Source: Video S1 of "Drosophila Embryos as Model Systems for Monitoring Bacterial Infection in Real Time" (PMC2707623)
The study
The authors inject bacteria, either non-pathogenic Escherichia coli or the insect pathogen Photorhabdus asymbiotica, or a purified Photorhabdus toxin (Mcf1), into living Drosophila embryos. They film the embryonic hemocytes, which are macrophage-like cells, by time-lapse confocal microscopy.

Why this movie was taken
It is part of the basic description of hemocytes meeting non-pathogenic bacteria, with no toxin. The embryo is otherwise wild type, injected at stage 15. Hemocytes express GFP through the srpGAL4 driver (green); the bacteria are E. coli BL21 (DE3) expressing a red fluorescent protein (red), injected as a suspension of 10^7 cfu/ml. Single panel, two colours merged. The general methods give a 63× objective and four optical slices every 120 s. The caption gives a duration of 50 min; the file has 30 frames, which does not exactly fit that interval. No clock or scale bar is visible in the first and last frames, and the time between injection and first frame is not stated.

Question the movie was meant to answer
How do embryonic hemocytes behave when E. coli are present, and what happens to the bacteria over time?

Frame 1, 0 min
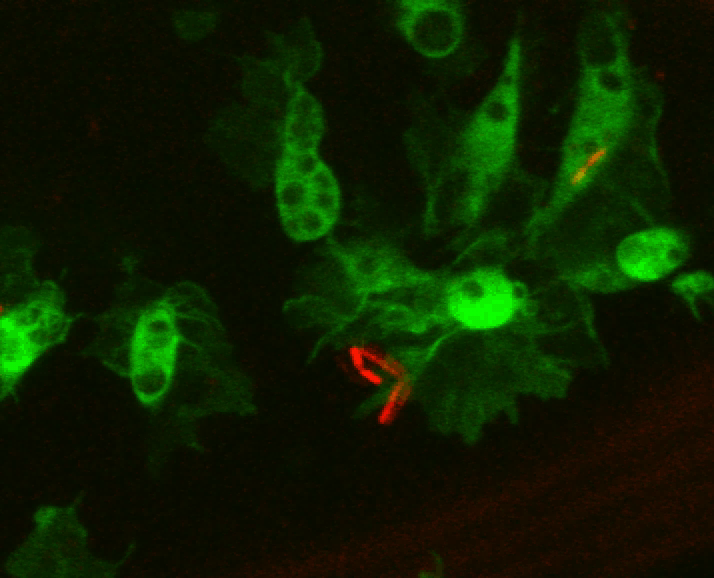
The embryo's innate immune cells are meeting bacteria they would rarely encounter inside an intact eggshell. Hemocytes, marked by srpGAL4-driven GFP, are macrophage-like cells that by stage 15 have dispersed through the embryo. In other work they crawl on actin-rich lamellipodia, clear apoptotic cells, and use surface receptors to bind microbes, wrap membrane around them and deliver them to acidifying, degradative phagosomes. The movie asks whether they do this to harmless E. coli, and what becomes of the bacteria.

The hemocytes look healthy and active: several have a compact, bright cell body with thin, ruffled or scalloped lamellae and stiffer, probably actin- or microtubule-supported ribs. Many bodies hold round GFP-excluding vacuoles, most likely phagosomes with previously eaten apoptotic corpses, though nuclei are not separately marked and the vacuoles carry no bacterial signal.

The encounter has already begun. A group of RFP-expressing rods lies against the lamella of the central hemocytes, partly overlapping GFP, so they are probably bound or being surrounded, but mostly not yet enclosed. Another rod overlies the body of an elongated hemocyte nearby, with mixed signal suggesting uptake; with so few optical slices, a bacterium resting on the surface cannot be excluded. Intact rod shapes and strong RFP indicate little degradation so far.

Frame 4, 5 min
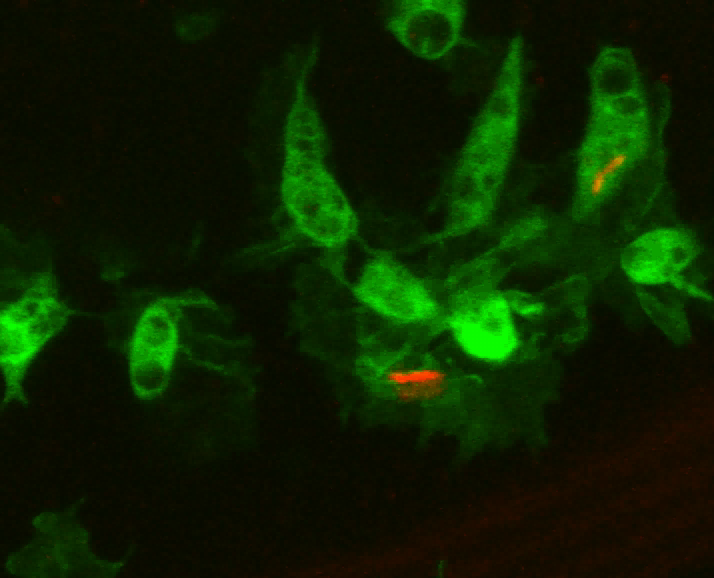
The central hemocytes are pulling the bacteria in from the edge of the lamella, the stage between binding and closure of a phagosome. The rods begin as an open zigzag at the margin, shift inward by about 3 min and then, most abruptly by 5 min, fold into a compact, side-by-side bundle surrounded by lamella. The lamella has also spread beyond them, and the brightest cell body has moved closer. Actin-driven membrane wrapping with myosin-assisted retrograde pulling would probably do this, though actin is not labelled. Tumbling or tilting of loosely linked rods could add to the compaction, and these slices cannot show whether a phagosome has sealed or which overlapping cell is responsible.

In the elongated hemocyte, the rod travels with the cell body as its rear tapered end shortens, and becomes kinked. This strengthens the case for uptake, but firm surface attachment remains possible. RFP remains strong in both groups, so digestion is not yet evident.

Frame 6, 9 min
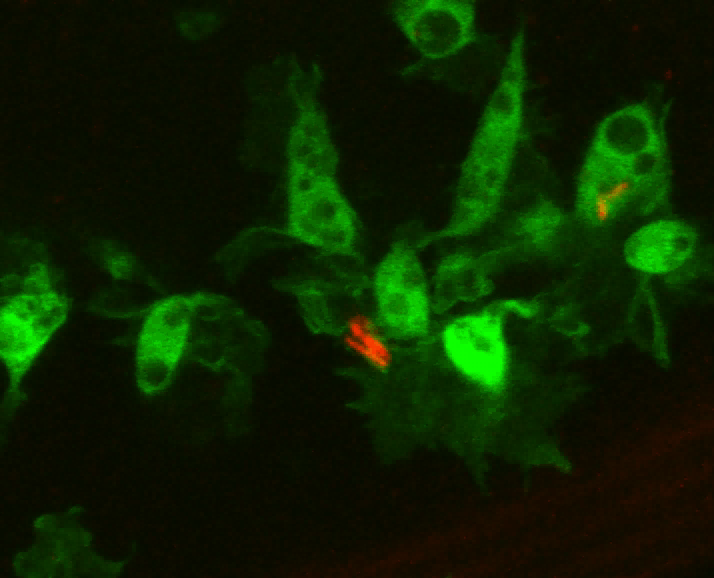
The hemocytes now sort out which cell holds the bundle. The rods swing and travel inward to lie just beside the paler central cell body, still separated from it by a narrow gap, while the brightest hemocyte moves the opposite way and pushes its spiky lamella further out. This makes the paler cell the likelier captor, probably hauling bound bacteria inward by actomyosin retrograde flow, although a shared tether between the cells is possible. The lamella that surrounded the rods at 5 min has drawn back on one side, leaving them at a cell edge beside a gap, so that earlier wrapping was not secure enclosure. Three or so rods remain parallel and brightly RFP-positive.

The elongated hemocyte pulls in its far end, mostly by 7 min, and rounds up. Its kinked rod, perhaps two bacteria end to end, stays in the body through this reshaping, which favours uptake. The large vacuole looks wider; swelling or fusion could explain this, as could a changed optical section through the rounded cell.

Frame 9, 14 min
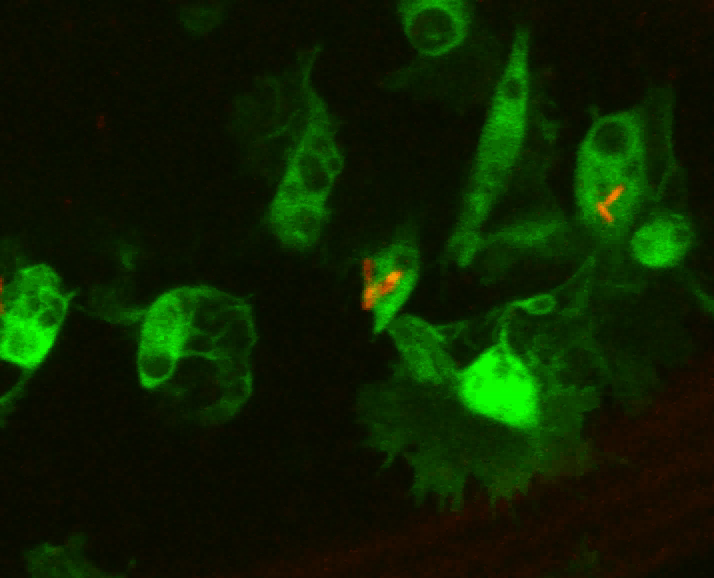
The paler central hemocyte now takes the bundle onto its body, confirming it as the likely captor. The rods swing against its flank by 10 min, overlap its cytoplasm at 12 min and splay into a V by 14 min, one arm lying across the body and the other still at the edge. This suggests piecemeal uptake, though cell rotation could also spread the rods. The mixed signal reflects overlap with GFP; intact, RFP-positive rods show no clear digestion.

The brightest hemocyte moves further away, leaving thin strands between the two cells at 10 min, probably retraction fibres or membrane tethers, then a broader process touching the captor's tip. Such separation resembles the contact repulsion known between embryonic hemocytes, but one encounter cannot establish it.

In the formerly elongated hemocyte, two rods hold a sharper V within the rounded body. Its large vacuole now looks smaller, so the earlier widening was probably a sectioning change, not swelling or fusion.

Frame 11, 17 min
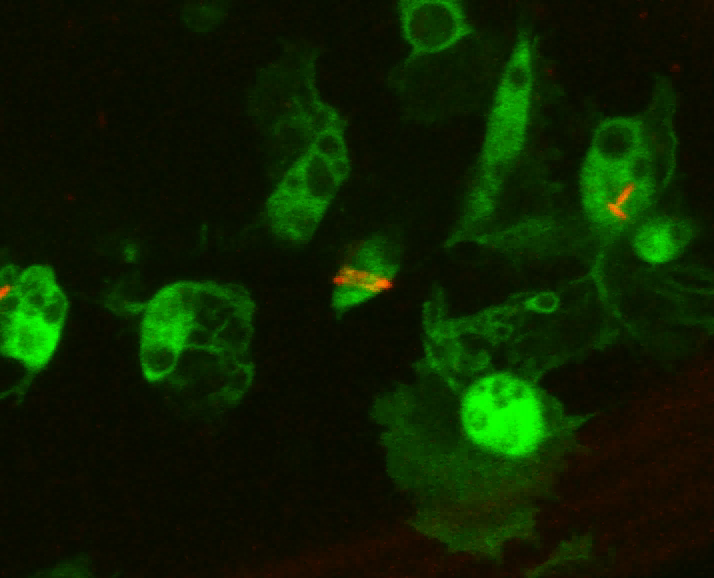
The captor and the brightest hemocyte now part completely. Their contact is reduced to a straight, taut-looking process by 16 min; by 17 min the captor has moved off with its rods, and the process has recoiled into a crumpled meshwork. In other work, colliding hemocytes become linked by a tensed actin fibre with aligned microtubules and recoil when their lamellae part (PMC4398973). That strengthens the case for contact repulsion, although ordinary retraction behind two diverging cells would look similar. The brightest cell rounds its body and advances its lamella away from the captor, its spiky margin becoming smoother. More vacuoles come into view in its body, probably brought into the section by rounding rather than newly formed.

In the captor, the V closes into a bundle spanning the body, with only a faint RFP smudge where the outer arm lay. This favours rotation over the piecemeal uptake I suggested at 14 min. Rod tips still reach both cell edges, so full enclosure is unproven. The other hemocyte's V persists, and a third, heavily vacuolated hemocyte, cut by the limit of the imaged field, also carries a rod. The captor's brightest RFP holds, but its summed RFP is about half that at 0 min; overlapping, tilted rods could account for this, so digestion is not yet evident.

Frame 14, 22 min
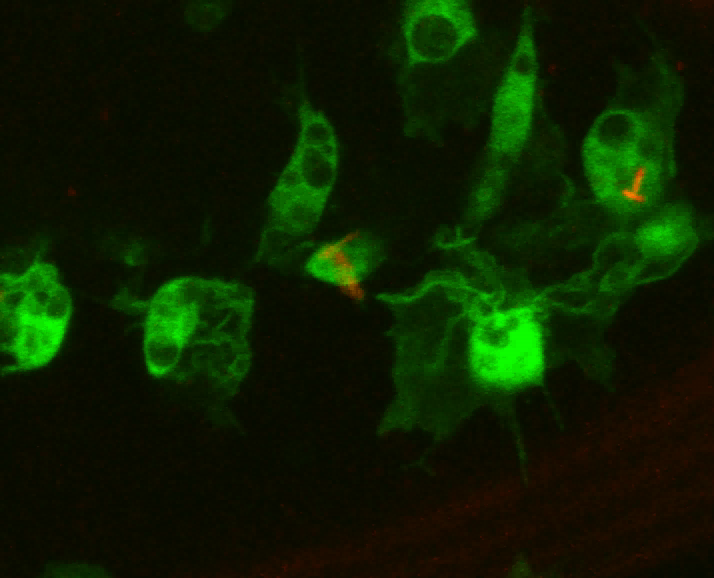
The brightest hemocyte reverses polarity, turning back toward the captor instead of continuing its escape. It first spreads lamella on the captor's side, at 19 min, then withdraws its former leading lamella, leaving thin fibres probably still anchored to the substrate. Ruffles and ribs build on the new side by 21 min, and the cell body follows quickly by 22 min; because the captor also draws away, the gap between them narrows only slightly. Actin assembly at the new front and actomyosin contraction at the new rear would explain this order. Any contact repulsion was therefore short-lived, and another cue, unidentified here, may now steer the cell.

The captor turns its bundle diagonally and splays it again, with one end beyond the GFP-filled body, so enclosure remains doubtful. It also gains a thin, then broader contact with the neighbouring vacuolated hemocyte, which has drawn in its far lamella. The captor's rods have dulled by roughly 40% since 17 min while the other hemocyte's V, under the same illumination, stays bright. Bleaching therefore cannot explain the change; sinking or tilting out of focus is likeliest, with quenching or early degradation possible. The third hemocyte's rod passes out of the imaged field by 19 min, so its loss says nothing about digestion.

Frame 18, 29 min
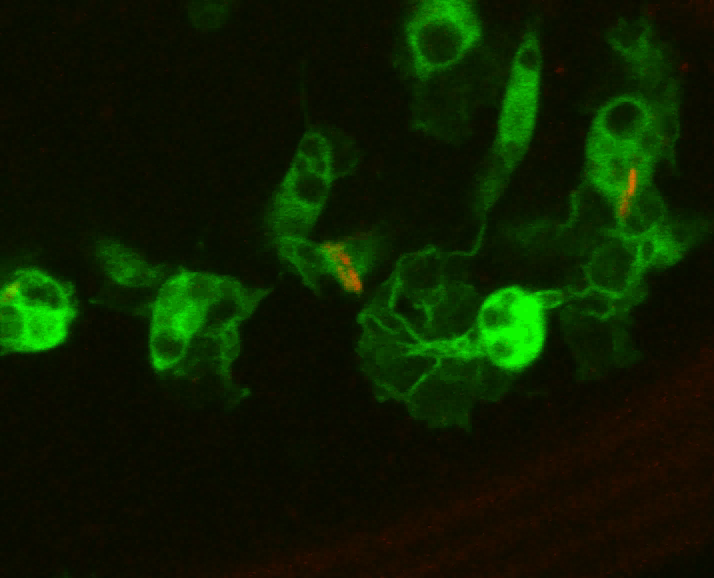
The brightest hemocyte turns its new front into one broad fan but does not follow it. Its last trailing fibres thin and shorten from 24 min and are almost gone by 28 min, while its ribs straighten and reach past the captor's rods. The tip then pulls back within about a minute while a side lobe fills in, leaving branched ribs converging on a stalk at the cell body. The body barely advances, so protrusion has uncoupled from translocation, probably through weak adhesion at the front or restraint by contacts behind. The fan takes no visible hold of the bacteria.

The captor's GFP and RFP fade together at 28 min, and its rods return sharp at 29 min, a clear focus change, though they do not regain their early brightness. The third hemocyte's RFP re-enters the imaged field at 24 min, then dims by 28 to 29 min with the rod now within the GFP-filled body. The other hemocyte's V straightens into an end-to-end pair by 26 min, then slides to or beyond the edge of the body. This weakens my confidence in full uptake there: the rods may be in a flexible compartment, or still at the surface.

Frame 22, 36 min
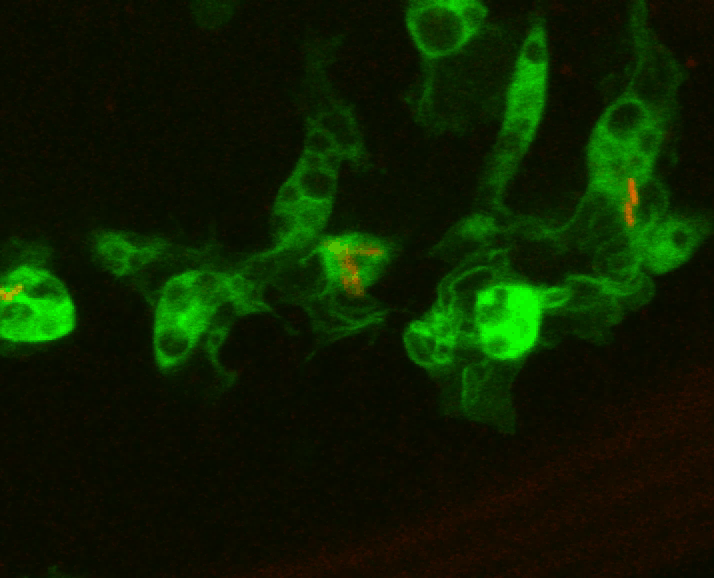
The captor and the brightest hemocyte meet again, and this time the brightest cell loses its fan. The captor spreads thin lamella past its rods, reaching the fan's corner at about 31 to 33 min. The fan's ribs buckle by 31 min and are swept into a looped knot by 33 to 34 min, while separate lamella persists on another side. Contact-induced cytoskeletal collapse would fit, and ribs that bend this way are more likely microtubule bundles than stiff actin; but the tip was already retreating at 29 min, so contact may only have hastened it. The captor's new lamella meanwhile narrows into fibres beside the knot.

The captor's body rounds up, and GFP-filled cytoplasm now borders nearly all of the rods' outline; the side rod, faint at 29 min, brightens at an angle to the bundle. Uptake looks likelier, although the slices cannot prove closure. In the other hemocyte, the outer half of the end-to-end pair is dim until 33 min and recovers by 36 min while the inner half stays bright, as tilt or focus would produce. The third hemocyte's RFP brightens and resolves into a bent rod or pair enclosed by GFP-filled cytoplasm, so digestion is still not evident.

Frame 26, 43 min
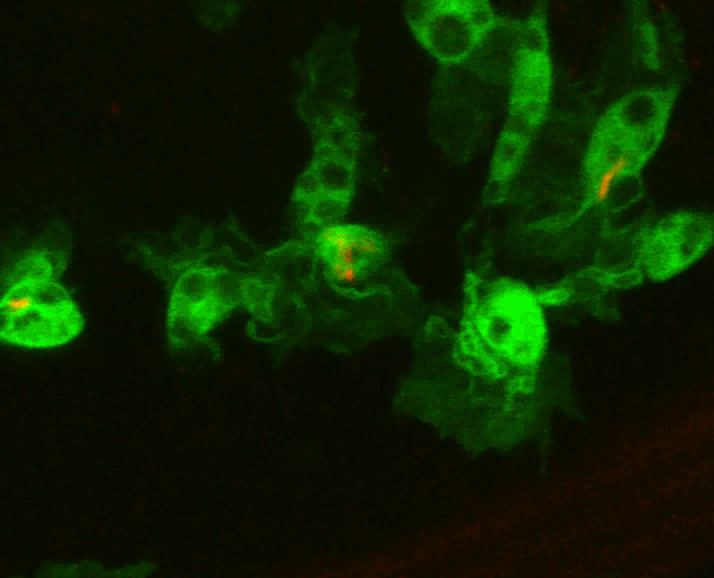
The brightest hemocyte recovers from its collapsed fan by building a new front in a different direction. It folds the looped ribs back against its body, while the lamella that survived the collapse first shrinks and crumples until about 40 min, then spreads as a broad, nearly rib-free sheet by 43 min. Fresh actin-driven protrusion probably outpaces microtubule entry there, though neither is labelled. The captor likewise replaces its fibres with a wide lamella, pressing one curved rib toward its body. By 43 min the two sheets almost meet again, so neither cell has been durably repelled.

The captor's rounded body now surrounds the bundle more completely, including the end that used to project, which further favours uptake. The side arm is fainter while that end stays bright, so tilt explains this at least as well as digestion. The end-to-end pair swings back into its hemocyte's body by 43 min, partly restoring the case for internalization there. The third hemocyte's RFP becomes compact, but still bright.

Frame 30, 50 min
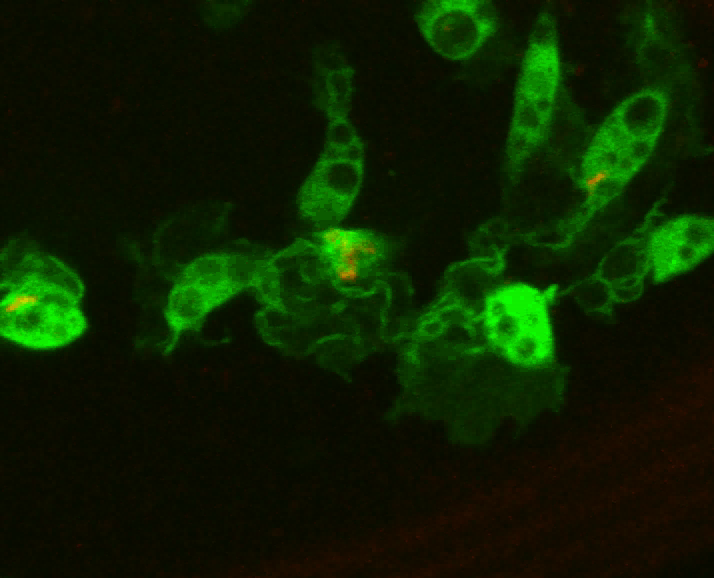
The brightest hemocyte reopens its folded ribs toward the captor, as the captor's own lamella fills with wavy ribs. The brightest cell's ribs project outward by 47 min, loop at 48 min and meet the captor's edge as a network by 50 min. If these are microtubule bundles, they are re-entering lamella that had outpaced them, though the far sheet stays nearly rib-free. Its link to the opposite neighbour pinches to a stub and a faint thread, so contacts are still being remodelled one by one.

The captor keeps its bundle within the body at nearly constant RFP, consistent with retention after uptake rather than progressive digestion. In the formerly elongated hemocyte, the bent RFP pair dims from 45 min, first one half and then the other flickering, and one short rod remains at 50 min; its summed RFP is then less than half that at 43 min. Tilt or focus explains this at least as well as digestion. The third hemocyte's compact RFP lengthens again, arguing against breakdown there, and lies among vacuoles with bright cytoplasm on every side, the clearest sign of uptake in this movie. The hemocytes therefore remain motile and hold their bacteria, but killing is unresolved: RFP can outlast viability.

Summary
Embryonic hemocytes crawl on thin lamellae, bind bacteria at the cell surface and draw them toward the cell body. At 0 min several RFP-positive rods lie against the lamella of the central hemocytes. By 5 min they are gathered into a bundle, and by 9 to 14 min the paler cell has pulled it against and over its body, probably by actomyosin-driven retrograde flow. This captor parts from the brightest hemocyte at 17 min. Its rods still project at 22 min, but cytoplasm borders over 90% of their outline by 36 min, against about 40% at 9 min, and they stay with the cell to 50 min. Two other hemocytes also carry rods while changing shape; in one, the rod is bordered by cytoplasm on every side from 33 min. Meanwhile the brightest cell reverses polarity by 22 min, loses its fan of ribs by 36 min as the captor's lamella reaches it, and builds a new front by 43 min. The hemocytes remain motile throughout, with neither lasting paralysis nor obvious death.

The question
The movie answers this partly. Hemocytes stay active and capture E. coli: the captor's progress from lamellar binding (0 min) through bundling (5 min) and transfer to the body (9 to 14 min) to retention (36 to 50 min) shows this best. Internalization is likely but unproven here, since few optical slices and no membrane marker cannot show phagosome closure. In other work on stage 15 embryos, hemocytes bound RFP-expressing E. coli at the surface and moved them into the body, and a pH-sensitive label confirmed engulfment (PMC4912690). The bacteria's fate is unresolved. The captor's RFP falls to about a third of its 0 min value by 22 min, then shows no further steady loss to 50 min. Rods in a neighbouring hemocyte keep their brightness until 43 min, so bleaching is not the cause. Overlap, tilt, depth, quenching in a phagosome or partial degradation could be, but the plateau argues against steady digestion. No multiplication or release is evident, and killing was not measured.

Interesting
First, the ribs buckle, loop and extend again (31 to 50 min) around contact between two hemocytes. They may be microtubule bundles reorganised by contact repulsion, since colliding hemocytes are known to align microtubule bundles along a tensed actin fibre before recoiling (PMC4398973). Confidence is moderate for their identity and low for contact as the cause. Labelling microtubules and actin together, and scoring many collisions, would test it.

Second, the rods in the formerly elongated hemocyte change from a V (9 to 22 min) to an end-to-end pair (26 to 36 min), and never appear inside its large dark vacuole. They may be joined bacteria in a tight, flexible phagosome that has not fused with older corpse-containing vacuoles. Confidence is low, because they could be outside. Membrane and lysosome markers with full z-stacks would test it.

Third, the brightest hemocyte repeatedly extends lamella near the bacteria but never visibly takes them. Its vacuoles suggest it has already eaten corpses, and corpse uptake is known to prime embryonic macrophages for E. coli uptake through calcium, JNK and Draper (PMC4912690), so a lack of priming is an unlikely reason. Capture by the paler cell first, or neighbour contact, may simply have denied it access. Confidence is low from one cell. Scoring uptake against contact and distance to free bacteria in many hemocytes would test it.

